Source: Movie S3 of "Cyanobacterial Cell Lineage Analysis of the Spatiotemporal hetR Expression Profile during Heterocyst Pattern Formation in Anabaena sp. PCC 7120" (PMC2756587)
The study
The authors film single filaments of the cyanobacterium Anabaena after removing combined nitrogen (nitrogen step-down), a condition under which some cells can become heterocysts, cells specialised for nitrogen fixation. They trace cell lineages and follow the activity of hetR, a gene required for heterocyst development.

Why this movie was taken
It is a reference for their microchamber recordings. Filaments of a hetR promoter-gfp reporter strain, pre-grown with nitrate and washed, lie beneath a flat nitrogen-free (BG-11 0) agar plate without microchambers, at 30 °C in the light, with less excitation light. Left: bright field (morphology). Right: GFP in greyscale, where brighter means more hetR promoter activity; phycobilisome fluorescence was not recorded. The number at bottom right is hours after nitrogen step-down, from 17 to 42 over 26 frames (about one per hour). 20× objective; scale bar 45 µm.

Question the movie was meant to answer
How do cell division, cell shape and hetR promoter activity change over time in individual filaments after nitrogen step-down, and in which cells?

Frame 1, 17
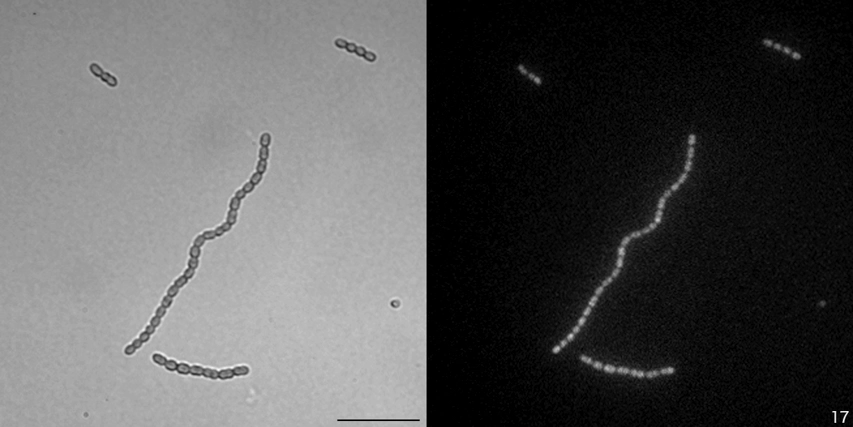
Anabaena grows as a chain of cells that share a continuous periplasm and exchange small molecules, so each filament behaves as one organism. When combined nitrogen runs out, work in this genus shows that accumulating 2-oxoglutarate activates NtcA, which helps induce hetR. HetR then promotes its own expression, while inhibitory peptides derived from PatS and HetN restrain neighbouring cells. Selected cells become heterocysts, which stop dividing, build a thick envelope and fix nitrogen for the vegetative cells, receiving fixed carbon in return. The hetR promoter-gfp reporter lets the experiment ask which cells raise hetR, and whether this precedes or follows changes in division and shape.

At 17 h, the filaments still look vegetative. One long filament, one of roughly ten cells and two very short ones consist of similar small, rounded to oval cells, some elongated or constricted in the middle and so probably dividing. No cell has the enlarged, distinct form of a mature heterocyst. All cells show weak GFP with modest differences, slightly higher in one terminal cell of the long filament and in a few interior cells, so no spaced pattern is evident. Selection may be late here, perhaps because nitrogen reserves persist, but GFP carried over from earlier expression could also mask small differences in current promoter activity.

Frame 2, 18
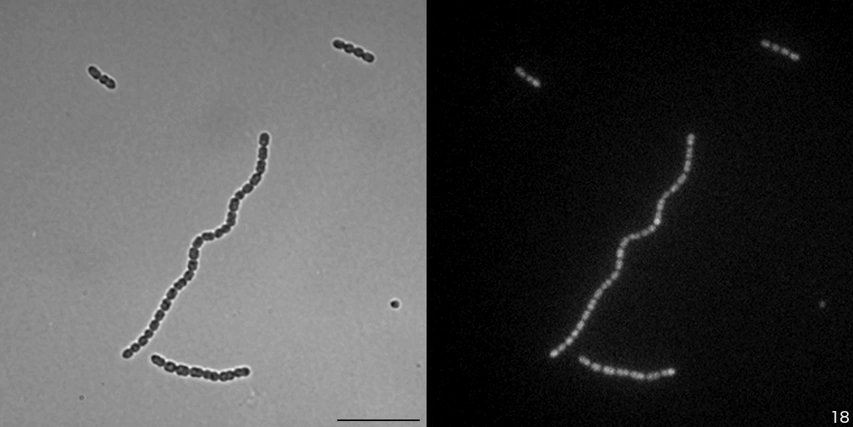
The filaments are still growing and dividing as vegetative chains, and hetR promoter activity may be starting to differ between cells. Several elongated cells now show a clearer waist, including some around the bends of the long filament and near one end of the roughly ten-cell filament. They are probably building division septa, although a focus change that darkened every cell also sharpens these outlines. The long filament has lengthened by about 2-3%, consistent with slow growth on remaining nitrogen reserves.

One interior cell, at the bend about a third of the way along the chain from its upper end, holds roughly 1.7 times the typical GFP. It was already among the brighter cells an hour ago, at about 1.6 times, so this is a lead being kept rather than a sudden switch. Early HetR self-amplification in one cell could explain it, but an unequal share of GFP between sister cells would look the same. It has no distinct heterocyst shape, and elsewhere GFP remains nearly uniform, so no spaced pattern has emerged.

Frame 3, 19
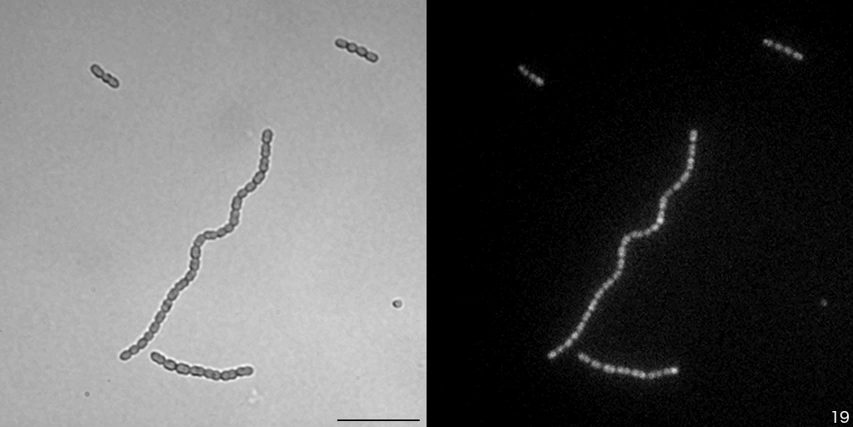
The filaments are still growing vegetatively, and the one cell with higher hetR reporter signal has kept it. Both ends of the long filament have moved slightly outward, and the shorter multicellular filament has also lengthened, by roughly 3-4% in this hour. Nitrogen reserves or recycled cell protein are probably still supporting synthesis. The cells look paler and their waists softer because focus changed again, so neither pigment loss nor reversal of constriction can be inferred, and no new septum is clear.

The GFP-rich cell at the bend remains brighter than its neighbours despite the refocus, which makes a focus artefact less likely. It lies at an elongated, waisted cell or newly forming sister pair, so unequal GFP inheritance and early HetR self-amplification both remain possible. A terminal cell of the shorter filament is also modestly bright. Neither cell has heterocyst morphology, and no regular spacing has appeared.

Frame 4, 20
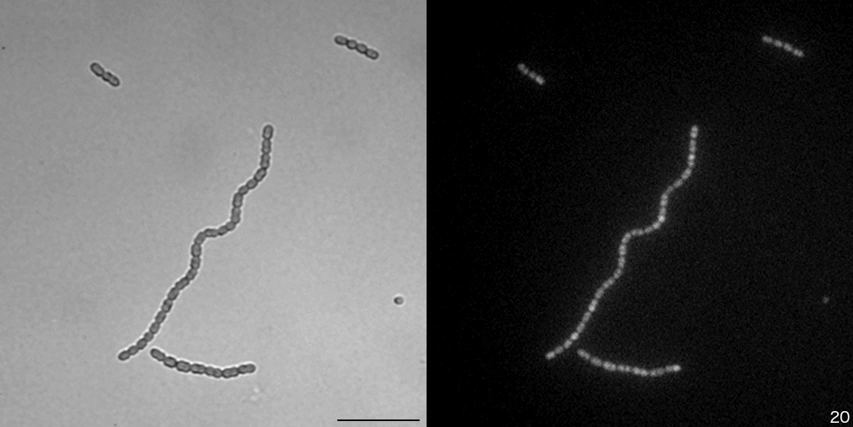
The filaments are still lengthening as vegetative chains while small cell-to-cell differences in hetR reporter level begin to persist. The long and the shorter filament have each grown by roughly 2%, so cells still have nitrogen to build with, probably from reserves or protein turnover. Several cells remain waisted, but no division is clearly completed.

The cell at the bend has stayed bright, at about 1.6 times the typical level, so momentary focus or noise is an unlikely explanation. It has not clearly brightened further, as runaway HetR self-amplification would predict; stable GFP inherited unequally could look the same. It is no longer alone: two cells toward the lower end have reached about 1.5 to 1.6 times the typical level, and an interior cell nearer the upper end is slightly lower. These could be early candidates, but their lead is modest, their spacing irregular, and none has heterocyst shape.

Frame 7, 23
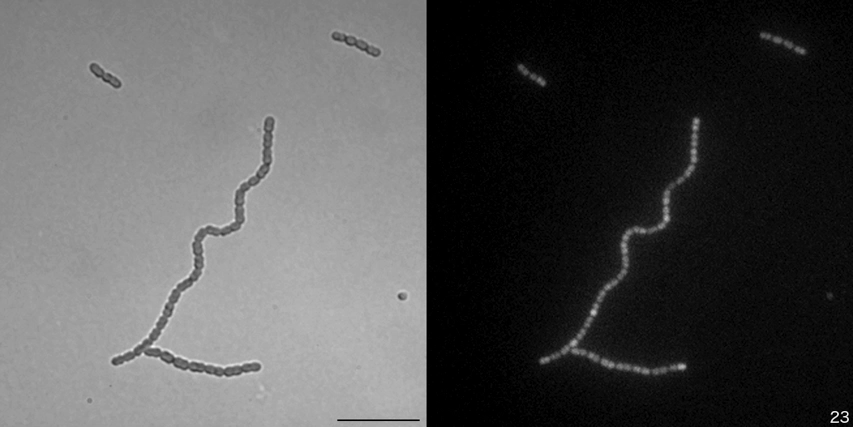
The filaments keep growing while more cells join the hetR reporter candidates, so selection still looks unsettled. The shorter multicellular filament has lengthened by about 10% in three hours and now touches the long one, which is also about 9-10% longer. The four-cell filament has grown too. Vegetative cells therefore still find nitrogen, probably from reserves or degraded protein such as phycobilisomes, which this movie cannot show.

In the long filament, one interior cell in the lower third has risen from about 1.5 to about 1.85 times the typical GFP and now leads the chain, as local HetR self-amplification would predict. The terminal cell of the shorter filament has also stayed bright and is among the brightest. The bend cell has been overtaken but not lost: it still holds about 1.6 times the typical signal, so it remains a candidate. Where the filaments touch, overlapping fluorescence may exaggerate GFP. No cell yet has heterocyst morphology, so reporter differences precede any visible shape change.

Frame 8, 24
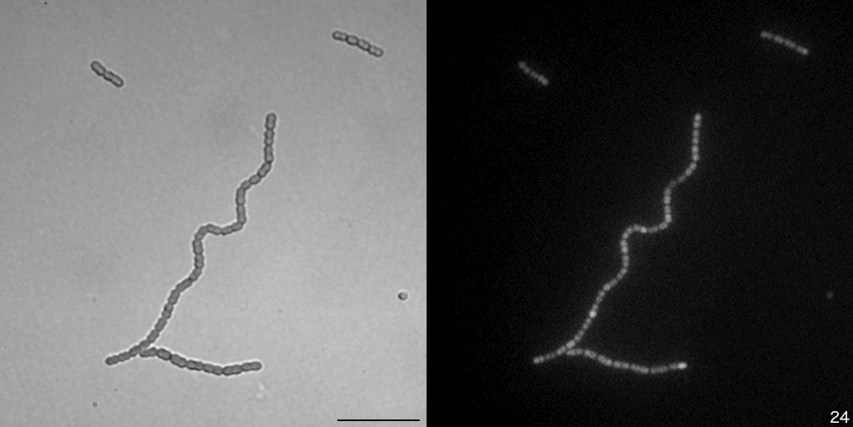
The filaments are still growing as vegetative chains, while the two strongest hetR reporter cells hold their lead. The bright interior cell in the lower third of the long filament and the terminal cell of the shorter filament remain brighter than their neighbours for another hour, and the terminal cell now stands out most. Persistence in a growing chain, where stable GFP should be diluted, favours continued promoter activity, probably through HetR self-amplification. A terminal cell has a neighbour on only one side, so it may hold less inhibitor.

One cell in the middle of the long filament, near the next bend, now also looks brighter, about level with the older bend cell, which keeps roughly 1.5 times the typical signal. The new cell lies roughly a dozen cells from the lower-third cell, close to the spacing typical of this species, but one frame cannot establish a pattern.

The long and shorter filaments have each gained about 4% in length. No cell has heterocyst shape, and no new division is clearly completed.

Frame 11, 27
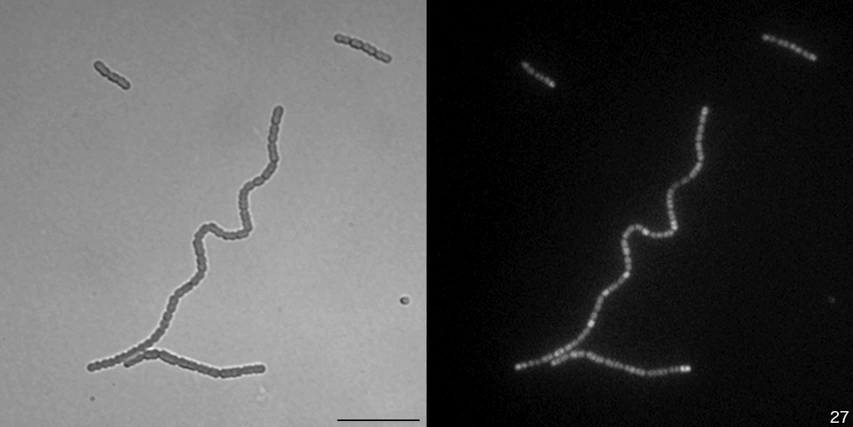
The filaments are growing faster as vegetative chains, and raised hetR reporter signal does not yet stop a cell from dividing. At the free end of the shorter filament, the single bright terminal cell has resolved into two adjacent bright cells, most likely sisters that inherited its GFP. The long-lived candidate at the upper-third bend has done the same: its one bright body has lengthened and become a bright adjacent pair. Since heterocysts cannot divide, neither parent was committed. Stable GFP cannot show whether both sisters still drive the promoter; inhibition between them might later leave one winner.

In the long filament, the lower-third cell and the one near the mid-filament bend keep their lead, and two cells between them have gained contrast. One of these, at the bend above the lower-third cell, was unremarkable at 24 h and is now nearly level with it. Candidates lie only a few cells apart in places, closer than typical mature spacing, so lateral inhibition has probably not finished selecting.

Since 24 h every filament has lengthened by about 15-17%, or roughly 5% per hour. No cell has heterocyst shape.

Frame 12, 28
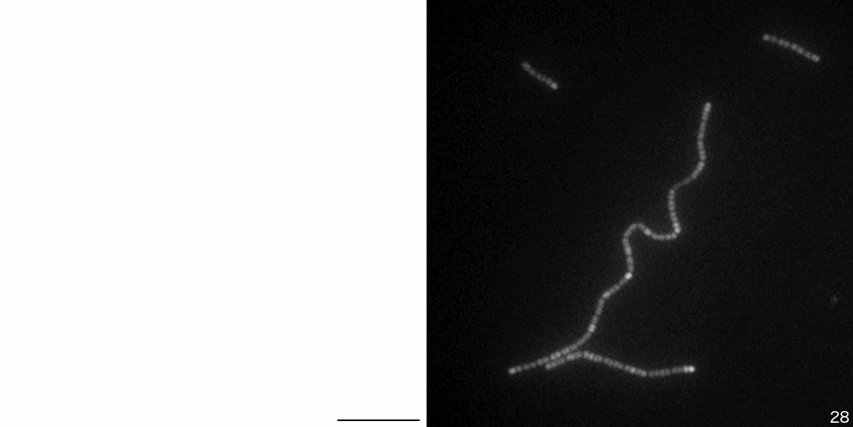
The filaments are still growing, and hetR reporter contrast is shifting among candidates rather than settling. One interior cell of the long filament, at the bend above the lower-third candidate and one of the two that had gained contrast by 27 h, now stands out most in that chain, at about twice the typical level. The lower-third cell remains brighter than its neighbours but has lost its lead, and its bright body looks longer, so it may be dividing. The newer leader is probably gaining ground through HetR self-amplification while inhibition or dilution holds the other back, though one frame cannot show that this will last. GFP looks dimmer in most cells at once, so a focus or exposure change is likelier than filament-wide promoter shutdown.

The bright pair at the free end of the shorter filament persists, with the outer probable sister perhaps slightly ahead. The long filament has lengthened by about 5-6% and the shorter one by roughly 7%, so vegetative growth continues. Bright field is saturated, so neither division nor heterocyst shape can be judged from it this hour.

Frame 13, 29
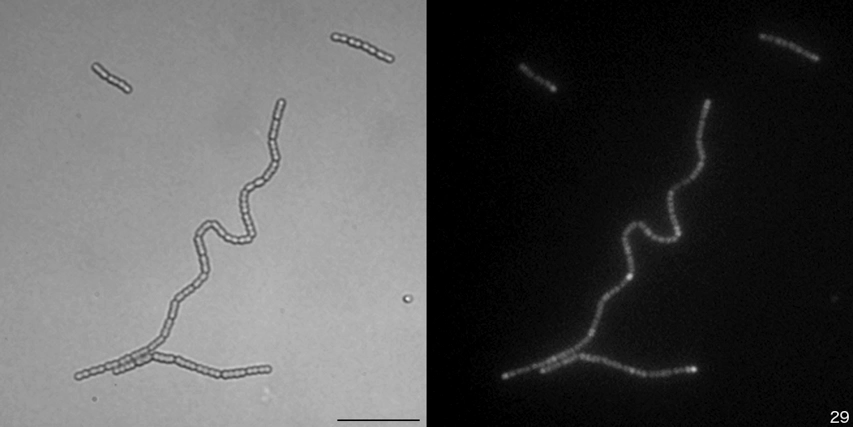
The hetR reporter lead at the bend above the lower-third cell has now lasted a second hour, so selection there looks less like a passing fluctuation. That interior cell remains the brightest in the long filament and stands out more from its neighbours, while the lower-third cell keeps only a modest lead. Most other cells look dimmer, as an exposure or focus change would also cause, so the evidence is relative contrast, not absolute promoter activity. HetR self-amplification, with inhibition of nearby cells, is the probable cause, but stable GFP cannot show when a losing cell shut its promoter off.

The free end of the shorter filament stays bright, and the outermost cell of the pair may be pulling ahead of its probable sister.

The long and shorter filaments have each lengthened by about 6%, so vegetative growth continues. Bright field is readable again: the leading cell still looks vegetative, and no cell has heterocyst shape. Reporter contrast therefore still precedes visible differentiation.

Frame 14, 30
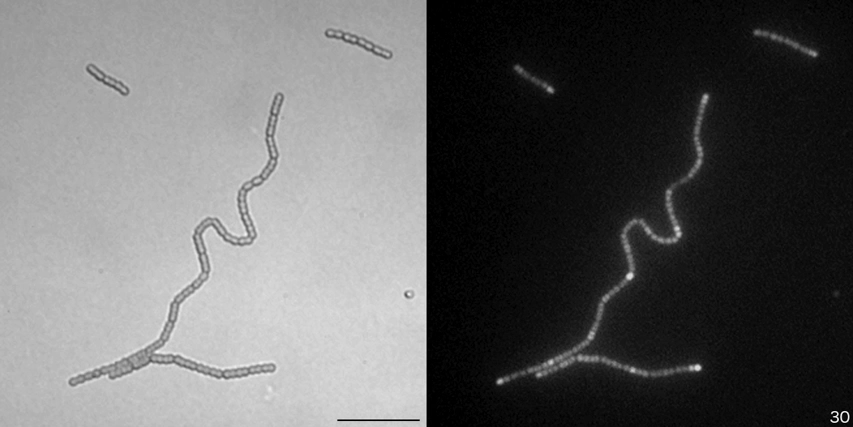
Selection appears to be sharpening, because the leading hetR reporter cells keep their rank while the filaments grow. The interior cell above the lower-third candidate leads the long filament for a third hour, and the free terminal cell of the shorter filament stays the brightest in its chain, its outermost cell still ahead of its probable sister. Most cells look brighter at once, which suggests a focus or exposure change rather than a common surge in promoter activity.

Secondary candidates persist. The pair at the upper-third bend is the strongest of them, and an interior cell of the shorter filament lies roughly ten cells from its bright end. The lower-third cell has resolved into two weaker adjacent cells, so it too probably divided instead of committing, sharing its GFP between daughters. Another long-filament cell stands out where the two chains touch, though overlapping fluorescence could exaggerate it, and both ends of the long filament are brightening. Spacing remains uneven.

The long and shorter filaments have each lengthened by about 5%, so vegetative cells still find nitrogen. No clear heterocyst shape is visible.

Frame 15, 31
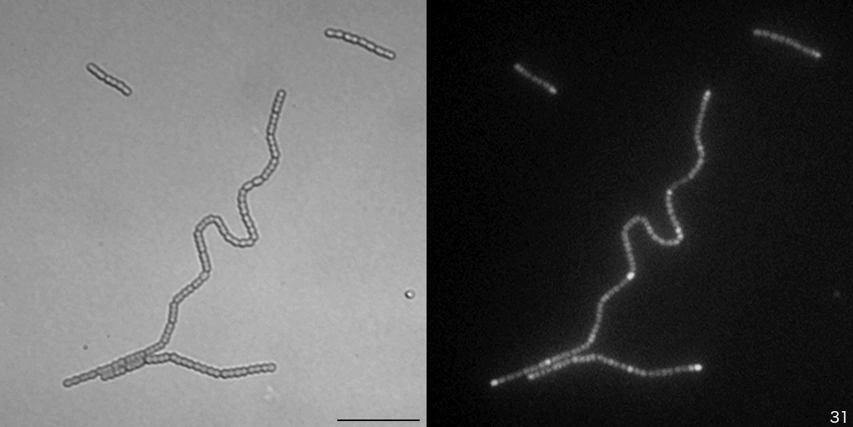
Selection is still broadening as well as sharpening, because the leading cells keep their hetR reporter signal while new candidates appear at a distance from them. The interior cell at the bend leads the long filament for a fourth hour, as does the free terminal cell of the shorter one. The daughters of the lower-third cell are sinking toward their neighbours' level, as dilution of shared GFP or inhibition would explain, but the pair at the upper-third bend is still bright.

The long-filament cell in the contact zone and the lower terminal cell have both gained contrast. Two further cells now stand out: one at an upper bend, and one about midway between it and the upper end, both in stretches with no older leader nearby. One frame cannot show that they will last.

The leading interior cell now looks slightly wider and rounder than its neighbours, possibly the first hint of differentiation, but sharper focus could exaggerate the outline. The shorter filament has lengthened by roughly 5%, so vegetative growth has not stalled.

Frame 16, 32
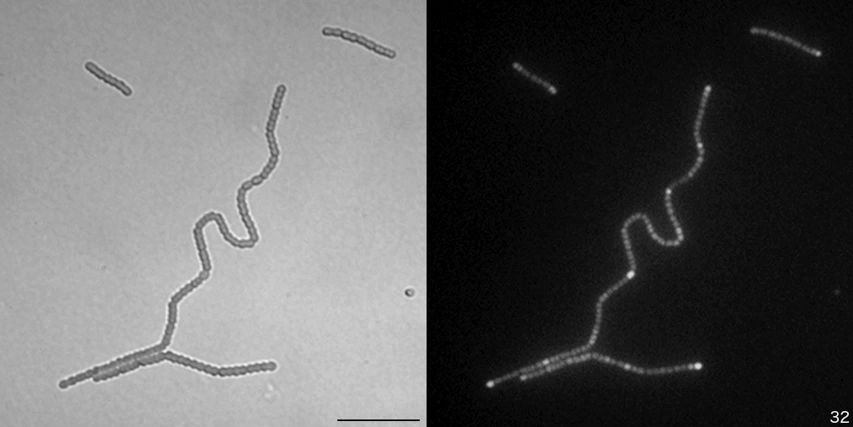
The leading cells are holding high hetR reporter signal while the vegetative cells around them keep growing, as expected if selection is stabilising. The interior leader in the long filament and the free terminal cell of the shorter one remain the brightest for another hour. The two upper cells that had just appeared also last: the one at the upper bend, and the one midway between it and the upper end, now more than twice the typical level. They are less likely to be passing fluctuations. Cells on the upper side of the upper-bend cell and on the lower side of the leader are relatively dim, which would fit inhibition by PatS-derived peptide, though dilution of old GFP by growth could look the same.

Selection remains incomplete: the adjacent pair at the upper-third bend has lost contrast but not disappeared, and gaps between candidates are still uneven.

The shorter filament has lengthened by about 4%, its inner end advancing along the long filament. The leader is wider than its neighbours under this focus too, which strengthens the hint that it has begun to differentiate, but no mature heterocyst is identifiable.

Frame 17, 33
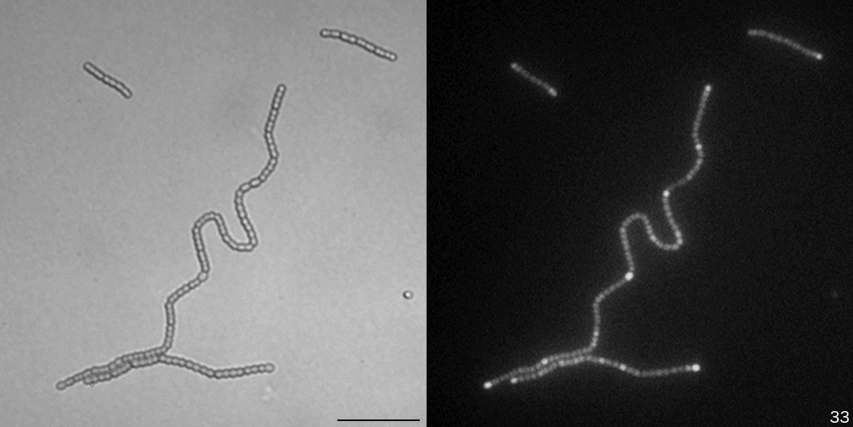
Selection is holding for the established leaders, and the first of them is changing shape. The interior leader is now clearly wider and paler than its neighbours, roughly 40% wider than the typical cell in the same frame, so refocusing alone cannot explain it; it is probably becoming a proheterocyst. The inner terminal cell of the shorter filament may be joining the leaders. It now outshines the cells behind it, so both ends of this chain are bright, as are the ends of the long filament. This supports the idea that terminal cells, having a neighbour on only one side, escape inhibition more easily. At the opposite end, the outermost cell remains far brighter than its probable sister, consistent with HetR self-amplification in one and inhibition in the other.

The upper-bend cell and the one nearer the upper end keep their contrast, while cells between the upper-bend cell and the leader remain intermediate, so the mid-filament candidates are not fully resolved.

The shorter filament has lengthened by roughly 5%, mainly at its inner end. The long filament has bowed in the contact zone, probably because growing cells push against agar and the adjacent chain.

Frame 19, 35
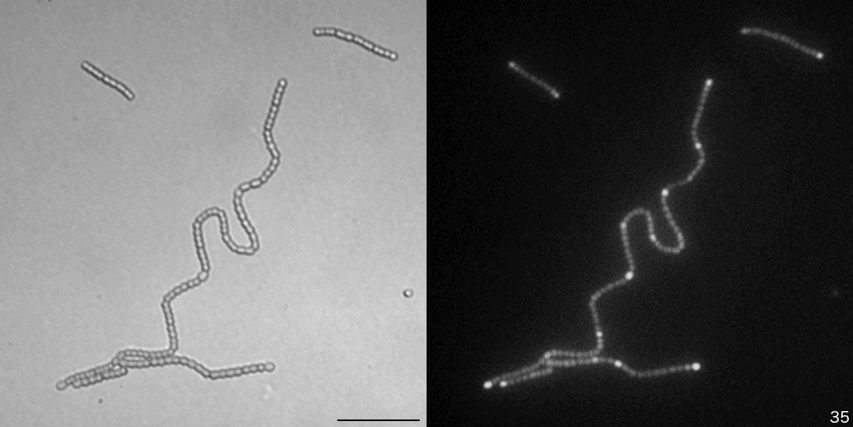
Growth has now parted the shorter filament while its selected cells differentiate. In the contact zone this chain no longer runs through its sharp bend: two cell ends lie side by side and slightly overlapped, so its inner stretch has probably broken away with its own bright terminal cell. Pushing by dividing cells confined under the agar is a likely cause.

The interior leader of the long filament and the free terminal cell of the shorter filament remain rounder, wider and paler than their neighbours, and neither has visibly divided, so both are probably proheterocysts; envelope and nitrogen fixation cannot be seen. Envelope building and loss of photosynthetic pigment, known from other work, could explain the outline and paleness. The upper-bend cell and the one nearer the upper end have begun to look slightly wider too.

Selection is still filling gaps. A cell in the lower third, probably descended from the earlier candidate, has regained contrast, and two mid-filament loop cells about seven or eight cells apart are rising. A cell inside the shorter filament and its inner terminal cell also stand out more as other cells dim.

Vegetative cells keep growing: the small separate filaments are about 11% longer than at 33 h.

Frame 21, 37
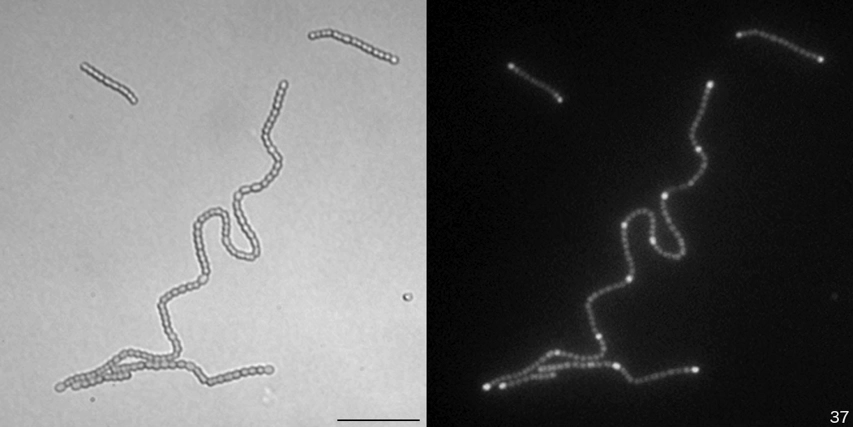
The hetR reporter pattern is becoming more regular as intermediate cells fade and gaps fill. The two mid-filament loop cells have gained contrast without either yielding, and the lower-third cell, the upper-bend cell and the cell nearer the upper end remain bright. In the shorter filament, the bright cell near the free arm persists while a rival a few cells inward fades, as lateral inhibition would predict. On the long filament's contact-zone stretch, one of two neighbouring bright cells has pulled ahead. Bright interior cells of the long filament are now separated by about 7-13 other cells.

The leading proheterocyst no longer outshines the upper-bend cell. Its hetR promoter may be past its peak, but falling oxygen could also limit GFP maturation, and focus has shifted. It remains broad and undivided.

The two parted ends of the shorter filament have slid further past each other, which confirms that the chain is broken rather than merely bent. Vegetative growth continues but is easing: the small filaments have lengthened by about 6-8% in two hours, with bright GFP at their ends.

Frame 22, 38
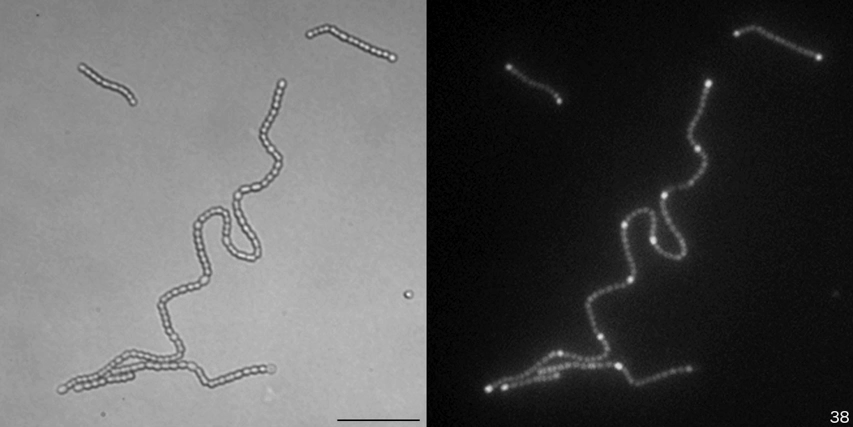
The filament has probably lost one of its most advanced cells. The free terminal cell of the shorter filament, rounder and strongly GFP-bright for hours, is now a faint ghost with almost no GFP, while the cell next to it keeps a clear outline and only moderate signal. Stable GFP would not vanish within an hour if the hetR promoter simply switched off, and refocusing would not spare the neighbours, so lysis or a leaking envelope is likelier than normal maturation. The cause is unknown; a half-built envelope or light stress are guesses. Its neighbour, now the end of the living chain, may later be freed from its inhibition.

Elsewhere the pattern holds. The two loop cells and the upper-bend cell stay bright and now look slightly rounder, so shape change may be following reporter contrast there too, though bright-field focus has sharpened. The interior proheterocyst remains broad and undivided. Vegetative growth is modest: the four-cell filament has lengthened by a few percent and bent.

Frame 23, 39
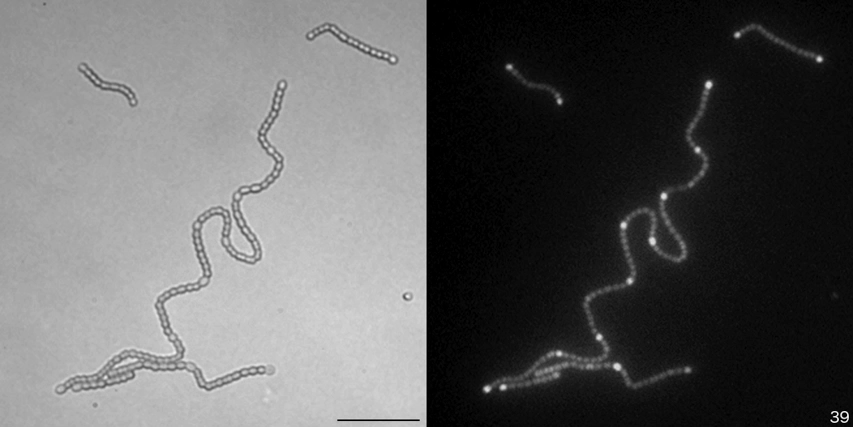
The pattern among interior cells is now holding rather than being redrawn: the cells leading in hetR reporter signal keep their rank in the long filament. The two loop cells, the upper-bend cell and the cell nearer the upper end stay bright and undivided, and all remain wider than typical cells after another refocus, which strengthens the case that their shape is changing. In the shorter filament, the bright cell at the base of the free arm is also broad and pale, so it is probably a proheterocyst too.

The ghost cell remains attached at the arm's tip, still almost without GFP. This persistence supports loss of its contents, perhaps leaving an emptied envelope. Its living neighbour has gained about a fifth in GFP while cells further in have not, which could be the first sign of release from inhibition, though one hour is too little to be sure. The cell at the new broken end of the inner fragment is also brightening slowly.

Growth is small this hour: the separate filaments have lengthened by only 2-3% and both bend further. Vegetative cells may be running short of nitrogen before fixation can supply them.

